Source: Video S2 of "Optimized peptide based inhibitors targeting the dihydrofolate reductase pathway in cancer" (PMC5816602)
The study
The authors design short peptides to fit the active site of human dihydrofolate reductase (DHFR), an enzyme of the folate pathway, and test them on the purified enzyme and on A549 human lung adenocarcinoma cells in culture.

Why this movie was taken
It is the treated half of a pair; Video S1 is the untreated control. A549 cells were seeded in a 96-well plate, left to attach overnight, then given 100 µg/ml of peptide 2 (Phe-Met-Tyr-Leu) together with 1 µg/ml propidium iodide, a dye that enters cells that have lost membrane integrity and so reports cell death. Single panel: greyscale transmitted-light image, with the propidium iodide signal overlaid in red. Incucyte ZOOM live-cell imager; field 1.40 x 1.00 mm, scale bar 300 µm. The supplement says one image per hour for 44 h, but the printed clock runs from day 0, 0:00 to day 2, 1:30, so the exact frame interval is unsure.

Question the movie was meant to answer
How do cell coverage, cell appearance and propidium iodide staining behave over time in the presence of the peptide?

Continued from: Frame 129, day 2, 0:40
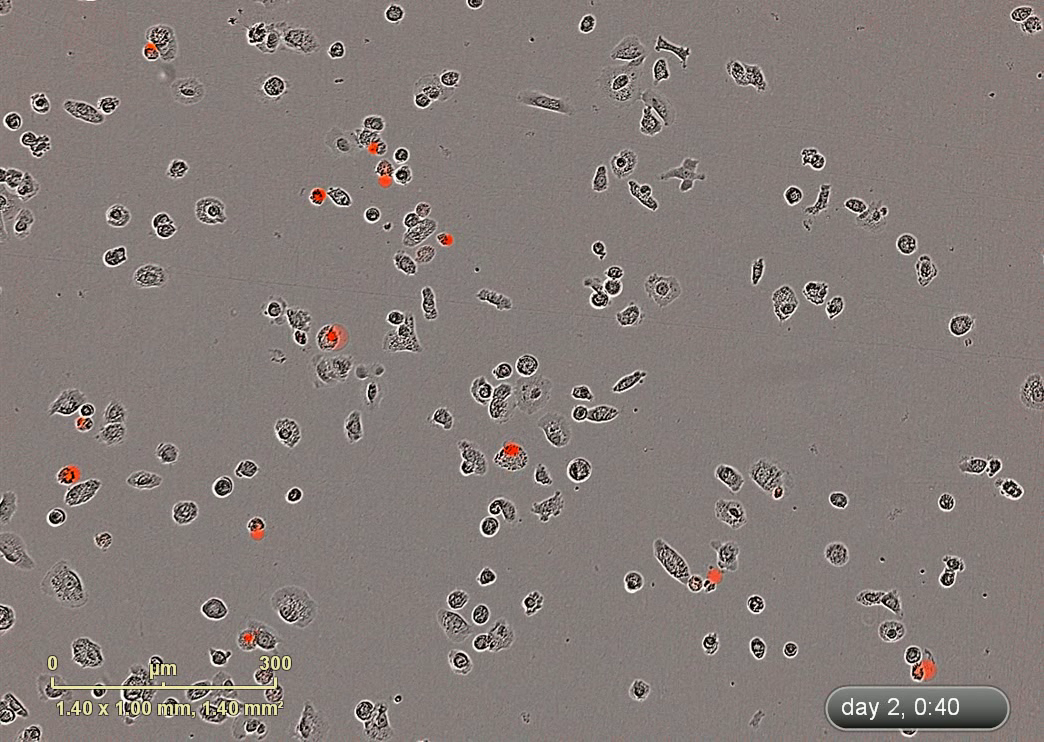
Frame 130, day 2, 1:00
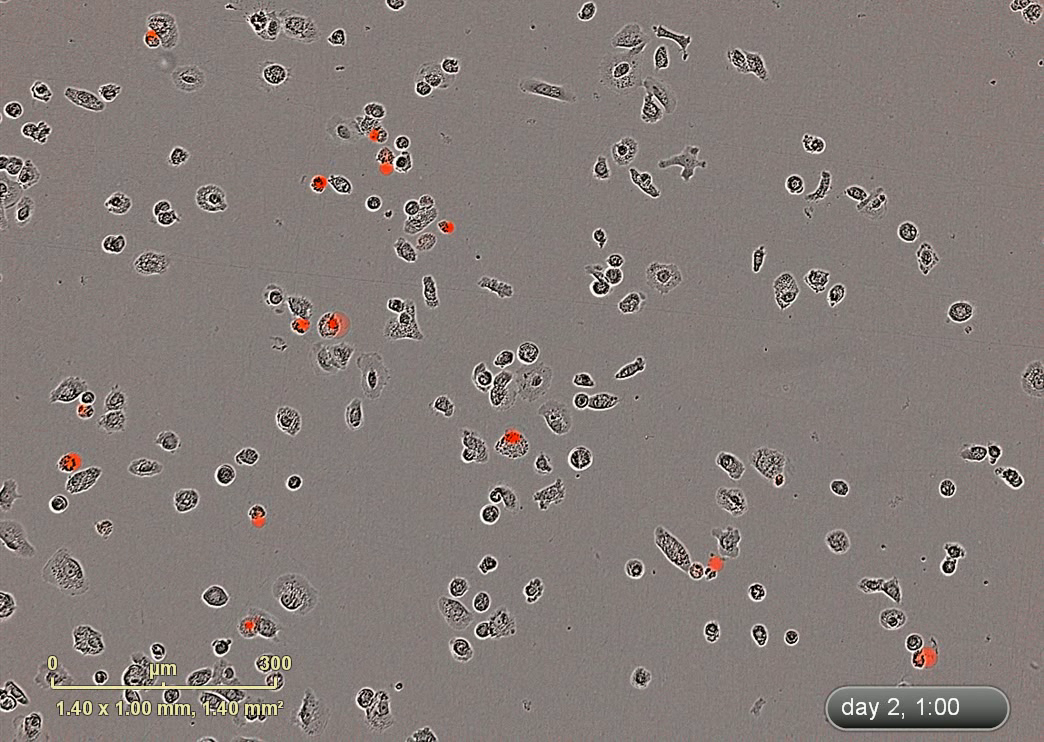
Another A549 cell loses its membrane barrier left of centre: the small round cell tucked between a spread neighbour and the lysed cell shows at most a trace of propidium iodide at 0:40 and strong signal by 1:00. It is the spindle-shaped cell that rounded by 21:30, so rounding preceded membrane failure by about three and a half hours, while the failure itself took about 20 minutes. Its spread neighbour still excludes the dye. Sitting beside a lysed cell could have exposed it to released contents, but chance clustering is equally possible.

The thin-sheeted cell has rebuilt a broad, scalloped sheet around the same narrow, dark nucleus, and the smooth pale lobes are gone. Those lobes were therefore not terminal blisters, as I had considered at 0:40, but more likely part of a reversible retraction. Re-extension this fast and complete needs energy, working actin and a membrane that still excludes the dye, even if the cell is badly stressed.

Elsewhere the central dying cell keeps its bright focus, most cells stay unstained, and coverage does not grow.

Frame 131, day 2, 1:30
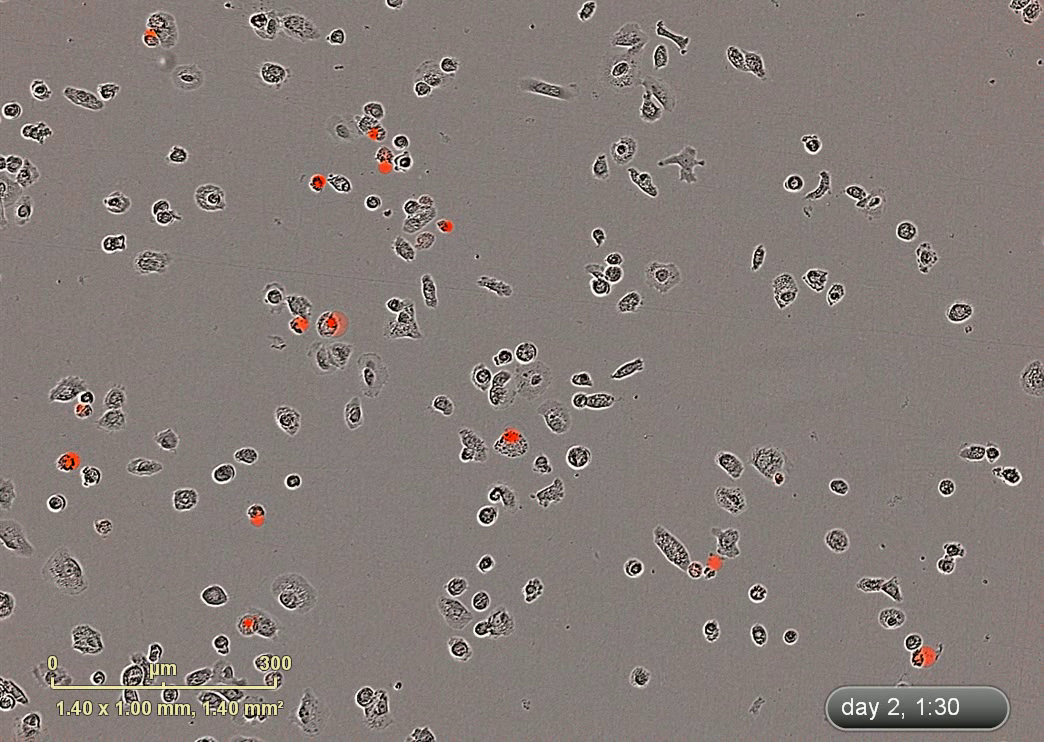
The spread A549 cell beside the lower-left corpse (strongly stained since day 1, 4:40) has now collapsed. Elongated at 1:00, by 1:30 it is a compact body with small lobes that still excludes propidium iodide. Fast contraction with blebbing suggests actomyosin tension and loss of adhesion early in death. Other cells here rounded before their membranes failed, but retraction can reverse, so its fate is open.

No further cell clearly becomes permeable. The cell that stained by 1:00 keeps strong signal, confirming lasting membrane failure, while its spread neighbour stays unstained. The thin-sheeted cell holds its sheet.

Coverage rose from about 22% to 26% by mid-day 0 and has since fallen to about 20%, as survivors contract and clusters break apart. Clear divisions are rare, and roughly fifteen cells or remnants carry dye, a minority that undercounts deaths because corpses lose signal. In the untreated culture (Video S1) coverage more than doubles, cells stay flat and late staining is rare, so shrinkage, stalled growth and late death go with the peptide in this single pair. Attributing them to DHFR needs direct evidence, such as rescue with thymidine and hypoxanthine.

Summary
A549 cells grow by spreading, crawling and dividing. Division needs nucleotides that DHFR activity helps supply, while propidium iodide marks cells whose membranes have failed. The culture begins sparse and almost unstained. In the first half day round cells flatten, neighbours make and break contacts, coverage rises from about 22% to 26%, and one cell clearly divides (day 0, 7:00 to 8:00). Cells then slowly contract and clusters break up, and coverage falls to about 20% by the end. One cell, faintly stained from the start, fails by day 0, 1:40; a second leaks from 12:00 and fails at 16:00; a third flashes strongly at 23:00 and fades. Deaths become more frequent after a day: three by day 1, 5:00, and at least five more between 7:30 and 11:30. Failures then continue in bursts to day 2, 1:00, usually after the cell has blebbed, rounded or contracted. By 1:30 many survivors look compact, and an elongated lower-left cell has collapsed unstained. Others still spread and reshape, so the population is impaired rather than uniformly dead.

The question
With the peptide present, coverage rises slightly, then declines to just below its starting value. Cells shift from a mix of spread and round forms toward more compact ones, though spread cells persist. Propidium iodide goes from no clear staining at 0:00 to a few cells at day 1, 7:30, about ten by 13:00 and roughly fifteen cells or remnants at the end, still a minority and an undercount, because some corpses fade within an hour. The untreated Video S1 starts at similar coverage, more than doubles it, keeps flat, spread cells, and shows several stained cells in the first hours but few later. So early deaths are not specific to the peptide, whereas the stall, the contraction and the late deaths are associated with it, in one field per condition. The movie does not test DHFR as the target.

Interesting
1. One thin-sheeted cell left of centre repeatedly loses and rebuilds its sheet, from about day 0, 21:00 to the end, more than ten times and always unstained. Stress-driven cycles of contractility are possible. I am confident of the cycling but not its cause. Live actin and calcium reporters, with a ROCK inhibitor, could test it.

2. Cells bleb or contract before membrane failure, with delays from under an hour to over 8 h: 20 to 40 minutes in two broad cells, about an hour near the lower-right corner, over two hours in the isolated lower-left cell, three and a half hours in a spindle cell. This could reflect different death pathways or one pathway at different speeds. The order is fairly certain in the cells followed, the pathways are not. A caspase-3/7 reporter with annexin V, and caspase or necroptosis inhibitors, would separate them.

3. Propidium iodide often lies in a disc beside the cell body. In the isolated lower-left corpse the signal halves within 40 minutes, then stays nearly constant while the disc first pales and later shrinks and brightens. In the lysed cell left of centre an emptied halo refills over hours. Blisters that hold nucleic acid and change volume are plausible; the varied directions argue against a fixed channel offset, but focus is not excluded. Membrane and DNA dyes with z-stacks would tell.

